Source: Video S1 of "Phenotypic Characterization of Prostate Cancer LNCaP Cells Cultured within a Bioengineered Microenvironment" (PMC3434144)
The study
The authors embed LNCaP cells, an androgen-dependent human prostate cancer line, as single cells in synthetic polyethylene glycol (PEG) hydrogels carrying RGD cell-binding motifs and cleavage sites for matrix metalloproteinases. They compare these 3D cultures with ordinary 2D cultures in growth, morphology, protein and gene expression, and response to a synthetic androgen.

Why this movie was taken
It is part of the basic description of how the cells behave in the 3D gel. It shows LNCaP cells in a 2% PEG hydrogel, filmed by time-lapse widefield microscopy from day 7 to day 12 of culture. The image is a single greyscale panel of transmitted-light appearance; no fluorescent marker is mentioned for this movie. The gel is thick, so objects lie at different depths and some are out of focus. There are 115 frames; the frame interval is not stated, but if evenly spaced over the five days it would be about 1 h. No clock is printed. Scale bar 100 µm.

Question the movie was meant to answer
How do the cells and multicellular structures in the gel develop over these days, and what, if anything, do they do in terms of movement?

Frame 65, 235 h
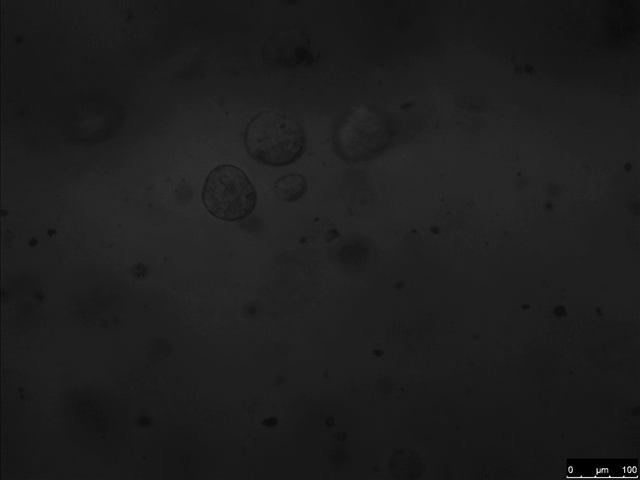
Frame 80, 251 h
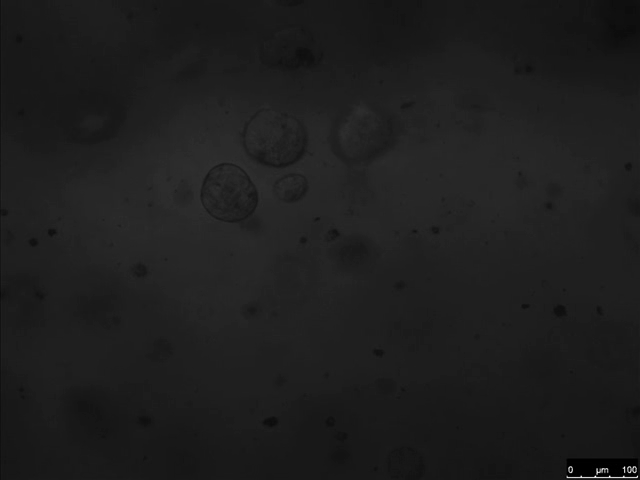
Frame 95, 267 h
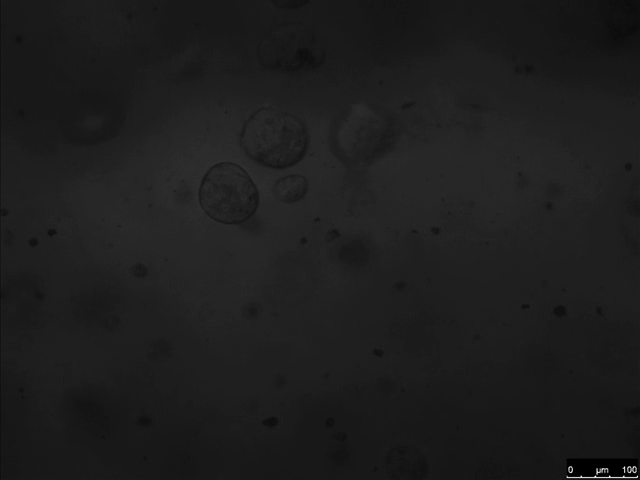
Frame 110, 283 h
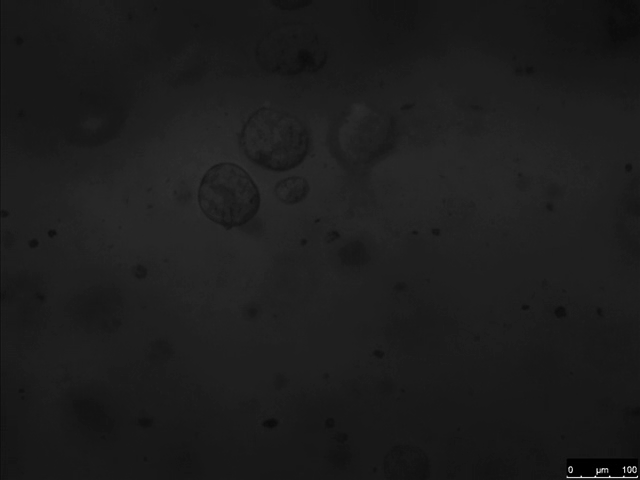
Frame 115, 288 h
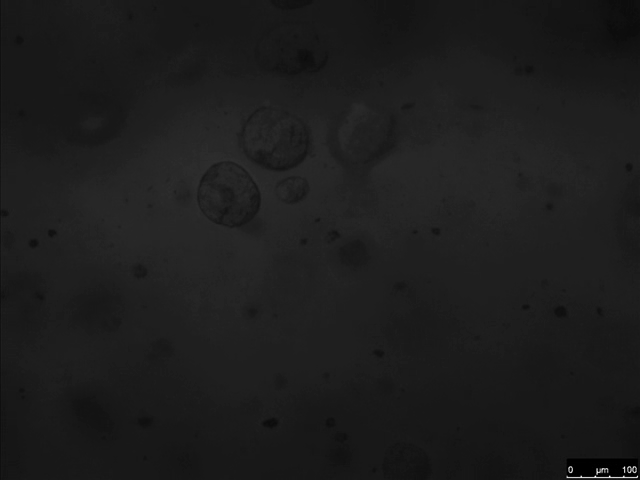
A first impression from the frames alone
A spheroid that had only expanded slowly pushes out a nub of about 6 µm and withdraws most of it within hours. Seen: a faint point appears at about 280 h and becomes a clear nub with dark streaks running inward at 283 h. It is nearly flat at 284 h, with a low residual tip through 288 h. All other changes in this spheroid's outline take tens of hours. Inference: the inward streaks suggest a local pull or rearrangement reaching into the tissue. That would fit a tethered contraction, a cell rounding for mitosis or extrusion, a multicellular bleb, or an aborted invasion attempt. The gel may also have yielded locally and then sprung back. Reversible protrusion from a rounded, poorly invasive colony would bear on whether its surface tests the matrix before invading.

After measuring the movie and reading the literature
One tumour ball briefly pokes out a nub
Once, in one of the few balls of prostate cancer cells that can be followed in a five-day movie, a smooth rim pushed out a bump about 4 micrometres high, which shrank within one to a few hours while the cells just beneath it rearranged; the cause is unknown.

What cannot be tested comes first. The movie has no nuclear, actin or death marker, no beads, no z-stack and no companion movie, so the cause of the event is open. The count is one nub in the one spheroid whose rim could be traced cleanly.

That egg-shaped colony grows smoothly, its radius rising about 0.13 µm per frame. At frame 107, roughly 280 h, a faint oblique point appears on its lower edge. It reaches 3.6-4.5 µm by frame 109 depending on the edge definition, turns dark and blunt at 110, and drops sharply at 111. Before frame 106 this stretch never rose more than 1.9 µm above the smooth rim. Drift is under 0.3 px and sharpness is flat across 109-111, so a focus jump is not the source.

The reader's account needs narrowing. The nub is nearer 4 than 6 µm. How fully it withdraws depends on the measure: the threshold edge stays low after 111, the gradient edge partly returns to 2.6-3.3 µm at 112-114 before falling to 1.4. One rim excursion of 3.5 µm occurs elsewhere, where a blurred neighbour overlaps, and one darkness test was not specific. The two inward lines, 11 µm apart, do not vanish with the nub: the right one is gone by 113, the left one lasts to the end.

The tissue beneath the nub changes about twice as fast as the rest for five frames. No other sector or time in this colony matches that over five frames (best 1.44 against 1.98). Single-frame changes of similar size do occur, and the neighbour has seven comparable windows without an established nub.

A one-cell event is my best guess: rounding or division (35%) or death (25%). The line spacing supports one cell, and dividing cells push on matrix (PMC7887597). Against routine division, the colony roughly doubled in volume (from radii) while only once showing this disturbance. A short actin probe (20%) fits the thin precursor and the partial return of the tip. A bleb, artefact or aborted invasion is less likely.

The paper reports growth by division, no migration and fingers by day 28, but no nub. Its opened figures are fixed images; day-14 colonies can have small tips. The real Figure 2 could not be seen. Short reversible protrusions from epithelial colonies are known (PMC8394122). What is left is a single unexplained instance in a new setting, worth little without minute-scale, labelled imaging.

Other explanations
1. Death, blebbing or extrusion of one rim cell, about 25%. For: dark spot inside in frames 113-115; interior not restored; unique in this colony. Against: no fragment outside by frame 115. Untested: no death marker.

2. Short actin protrusion that probes the gel, about 20%. For: thin oblique precursor over 3 frames, partial return of the tip at 112-114 in the gradient trace, RGD- and MMP-sensitive gel. Against: blunt and broad at 110; inward lines need a deeper change. Untested: sampling too slow, no actin label.

3. Multicellular bleb, pressure release, or gel yielding and springing back, about 10%. For: colony grows in a gel of about 4 kPa; mean radius dips 0.26 µm at frame 110. Against: the dip is within trace scatter and lasts one frame; nub is about one cell wide. Untested: no beads.

4. Debris, out-of-focus object, focus jump or codec artefact, about 6%. For: compressed video, blurred neighbour nearby (40-75°), small size (about 3 px). Against: drift and sharpness flat, 9 frames long, interior changes with rim. A z-stack is missing.

5. Aborted invasion or first step of the day-28 fingers, about 4%. For: fingers do appear in this culture by day 28. Against: no finger forms by frame 115.

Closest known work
Nearest opened: PMC8394122 (passages). MCF10A breast acini form short actin microspikes that probe the matrix and show a fast retraction and degradation cycle. Same: short reversible protrusion from a rounded epithelial colony. Differs: isolated acini on coated glass or elastomer, basement membrane, thin spikes, live series in min:sec.

PMC7887597 (passages): single cancer cells dividing in collagen push matrix outward along the mitotic axis; cites the same in alginate. Differs: single labelled cells.

PMC10605924 (passages): spheroid cells extend and retract 30-100 µm protrusions at about 21-25 µm/h. Differs: far longer, basement membrane and collagen.

PMC9523704 (opening passages): MDA-MB-231 protrusions exert stepwise forces, minute scale. PMC3848935 (passages): confined spheroids store growth stress.

Search results only, not opened: PMC4872764, PMC8074759, PMC8070162, PMC4632591. 10 searches found no such nub in LNCaP colonies in PEG. Left as new: only the setting (LNCaP, synthetic PEG gel) and one unexplained event.

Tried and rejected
- Focus jump, drift, spliced frame: rejected.
- Colony deflation: a growth plateau at frames 106-112 in the first trace was not reproduced by a better-centred one (0.26 µm dip at 110 only). Not claimed.
- Nub count in the rounder neighbour: first trace wrongly centred, second caught on specks and halo. No count. Its visible knobs look like specks at the rim (by eye), not measured.
- Ring-darkness specificity: failed. Not used as support.
- Threshold trace: local failures on the rim; used only for the nub sector.
- Interior disturbance as a division signature: tested after the first draft. Unique within this colony, which argues against routine division; comparable windows occur in the neighbour, so not a nub signature either.

